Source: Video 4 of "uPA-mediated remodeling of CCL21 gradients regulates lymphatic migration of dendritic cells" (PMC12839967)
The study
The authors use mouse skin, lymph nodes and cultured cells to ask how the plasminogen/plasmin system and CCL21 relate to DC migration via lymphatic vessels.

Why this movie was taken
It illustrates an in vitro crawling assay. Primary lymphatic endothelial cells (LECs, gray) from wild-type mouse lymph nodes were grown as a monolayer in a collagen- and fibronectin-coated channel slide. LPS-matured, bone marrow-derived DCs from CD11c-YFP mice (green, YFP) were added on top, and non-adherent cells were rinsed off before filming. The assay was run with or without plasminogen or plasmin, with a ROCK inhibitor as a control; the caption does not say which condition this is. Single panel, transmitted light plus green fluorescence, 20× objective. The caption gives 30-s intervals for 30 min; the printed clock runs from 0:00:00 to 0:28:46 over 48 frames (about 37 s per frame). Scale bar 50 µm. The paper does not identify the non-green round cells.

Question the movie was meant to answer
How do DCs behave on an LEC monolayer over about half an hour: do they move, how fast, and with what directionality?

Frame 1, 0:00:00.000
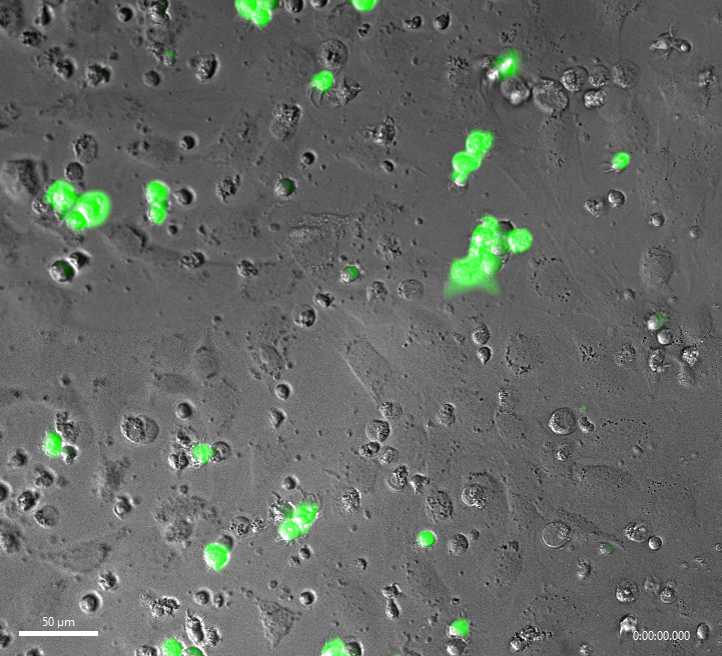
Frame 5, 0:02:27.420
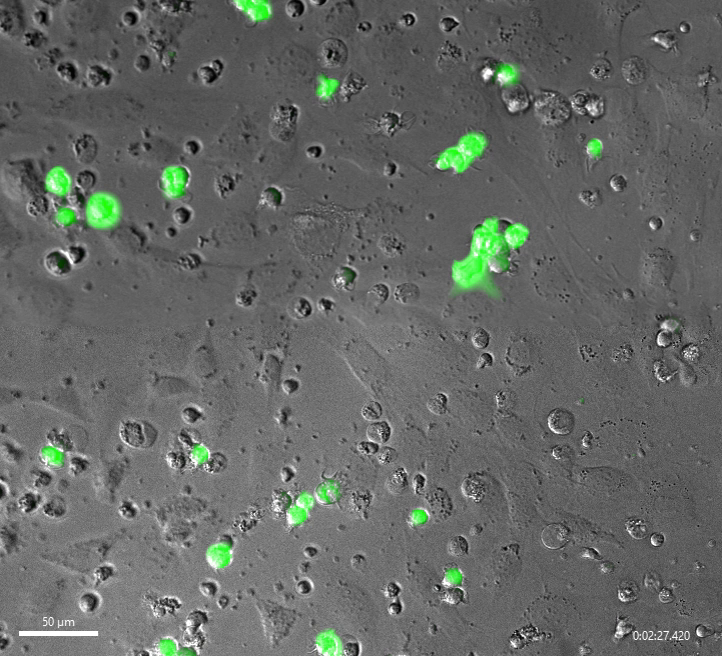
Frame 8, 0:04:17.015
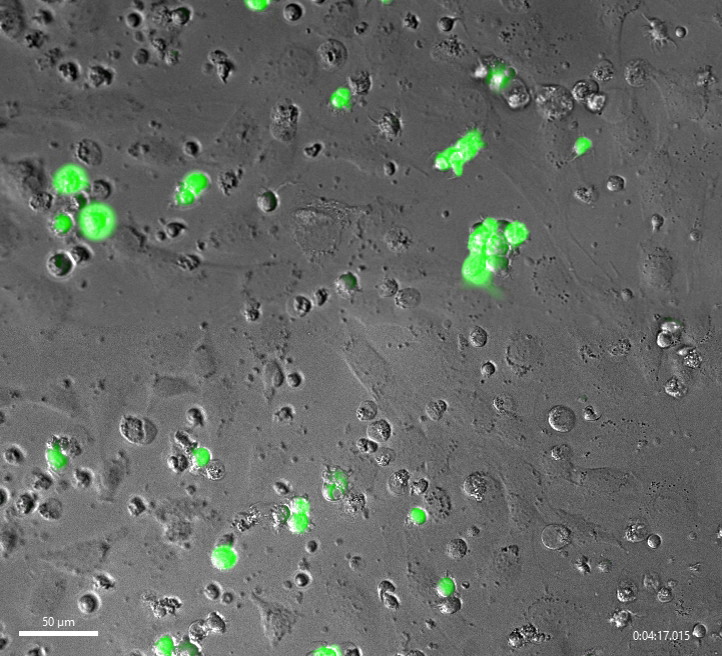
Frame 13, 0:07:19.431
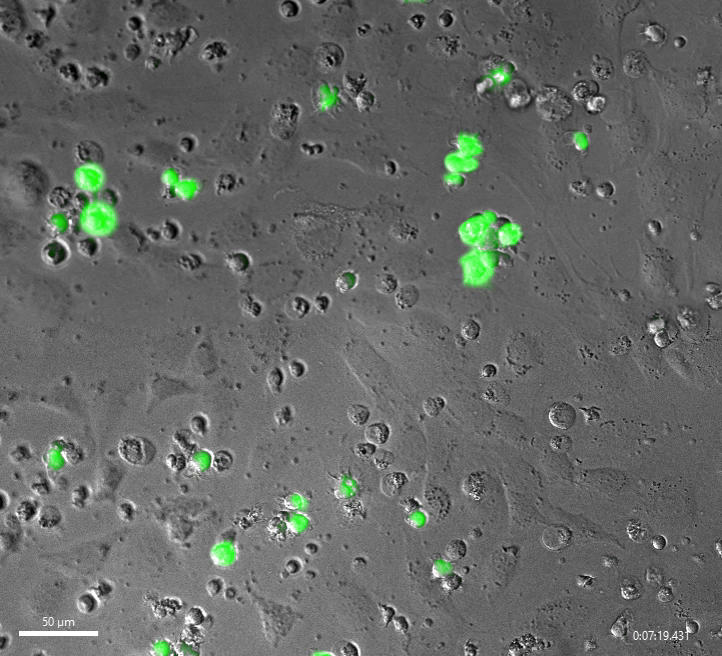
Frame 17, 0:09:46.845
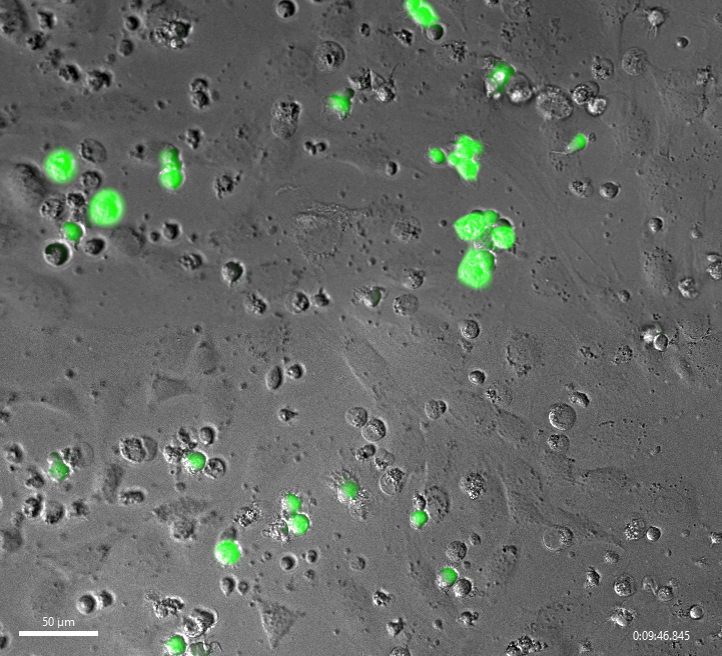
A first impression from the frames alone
Touching DC pairs rotate one way for long stretches while translating poorly. Seen: in the first pair the larger, brighter cell goes from above its partner, to upper right, right, lower right and then below it by frames 17-18. That is about a half turn in one sense over some 10 min, followed by a partial reversal. In the second pair the larger lobe goes from lower left, to below, lower right and then right of its partner, about 120 degrees in the opposite sense over some 6 min. The notes record separate 'pivots' but not that successive pivots add up. Inference: the low net-to-path ratio may hide a persistent rotational mode in which two front-driven cells held by adhesion convert traction into spin. Established elsewhere: confined doublets of other adherent cell types can rotate coherently. Opposite senses argue against stage rotation, a local vortex or a fixed cell chirality. Caveat: identity within the first pair is briefly uncertain when it compacts near frame 5.

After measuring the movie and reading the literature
Touching dendritic cells swing around each other
In one movie, two pairs of touching dendritic cells each swung a third to half a turn in one direction and then stalled or swung back; one swing is smoother than chance or free crawling predicts, but it is one cell moving around a nearly still partner, and the cause is untested.

Mature dendritic cells (DCs) on a lymphatic endothelial monolayer often stick together. The first reader saw two touching pairs turn one way for minutes and proposed a rotational mode hiding behind poor net movement. The tests that would settle the cause (blocking adhesion, ROCK inhibition on pairs, faster two-colour imaging) cannot be run on this movie.

The turning is seen in 2 of 2 named pairs. In the first, the larger cell goes clockwise from above to below its partner, about 178 degrees over frames 4-17 (8 min), nearly the same at five thresholds; it then turns back about 60 degrees and stalls. The second turns 121 degrees counter-clockwise in nine same-sign steps over frames 22-31 (5.6 min), then swings most of the way back by frame 43. A third pair swings about 100 degrees after a smaller opposite turn. The stage does not rotate.

Is it more than chance? When all windows are scanned against sign-flipped steps, the second pair is unusual (p=0.005) and the first borderline (p=0.052); window lengths were chosen from the data, so both are optimistic. Total angular range is not unusual over the longer tracks of any of the three pairs (p=0.09-0.14).

I first took this for ordinary crawling by cells tied to a partner. A stricter simulation went against the simplest form: free-DC tracks pivoting on a fixed partner never gave the second pair's swing. With both cells moving freely, it gave the first pair's in 10-29% of draws and the second's in 1-9%. Contact may therefore steady the motion, but this rests on one pair.

The proposed mechanism, two cells driving a spin together, is not supported. In the second pair the ragged cell stays put (tangential travel 1.1 um) while the smooth one sweeps 34.6 um. In the first, net motions oppose, but frame to frame the cells mostly move together (r=+0.79). The speed required, about 5 um/min, is ordinary here. Passive swinging by fluid or neighbours is not excluded. Nor do pairs translate worse than separate cells: net-to-path 0.26 and 0.13 against 0.08-0.28.

The paper analyses only crawling speed and chemotactic index, and its other movies cannot test the point. Rotating doublets with reversals are known in MDA-MB-231 cells (PMC8491951). What remains is a possible, short-lived DC version of a known behaviour, seen in two pairs of one movie, cause untested.

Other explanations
(1) Plain random crawling with contact only (about 20%). For: P1 scan p=0.052 and both-moving null 10-29%. Against: P2 scan p=0.005 and both-moving null mostly below 9%, anchored null zero.
(2) A coherent doublet mode with both cells driving, as the first reader proposed (about 10%, P1 only). For: opposite net tangential travel over f5-17 (-17.8 and +13.0 um). Against: frame to frame both lobes move together (r=+0.79); P2 is one-sided; P1 reverses or stalls after f18.
(3) Passive swing of a weakly attached lobe by fluid, or pushing by neighbours (about 12%). For: P1 is displaced by about 10 um between f1 and f2; P1 touches non-green cells at f4 and f18-20; P2's swinging lobe is smooth and shows few protrusions. Against: the third cell beside P2 does not sweep with it. Flow was not measured.
(4) Stage, splice, or segmentation artefact, or identity swap (about 3%): drift at most 0.3 px, opposite senses, threshold-robust, lobe order kept at f5.

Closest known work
PMC8491951 (opened by passages): freely crawling MDA-MB-231 doublets on an unconfined 2D substrate almost invariably rotate, with intermittent abrupt reversals; 57 doublets; reproduced by self-propulsion plus adhesion. Same: a touching pair turns one way, then reverses, on a flat substrate. Differs: cancer cells, about 7 turns in 900 min in the example; here at most half a turn, in about 8 min. Left as new: the cell type (DCs), the short time scale, and P2's swing around a still partner, in 2 pairs.
PMC5895587 (opened by passages): B-lymphocyte group motility; the returned passages mention no rotation.
Abstracts only: PMC9943890 and PMC5382290, rotation in epithelial colonies and border-cell clusters; PMC6440485, DC clustering in lymphatic capillaries.
No paper on rotating DC pairs appeared in 10 searches of open papers.

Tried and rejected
Unrestricted P2 segmentation merged with the cluster below; redone in a box. P3's first track locked on to a neighbour; redone. The lower pair and two large cells were viewed, not scored, because their partners change; so 3 scored pairs are a selected set.
First tether null used total range and favoured ordinary crawling; the window-scan null went against the anchored version, and I changed the explanation. Both nulls use centroid tracks with noise, which affects step size and lag-1 correlation.
'Pairs translate poorly' fails: net/path P1 0.26, P2 0.13, six separate DCs 0.08-0.28; 0 of 2 pairs fall below the separate-cell range. Some separate DCs (s6) touch non-green cells.
Cannot be run here: ROCK inhibition or adhesion block on pairs, two-colour labelling, 5-10 s imaging.

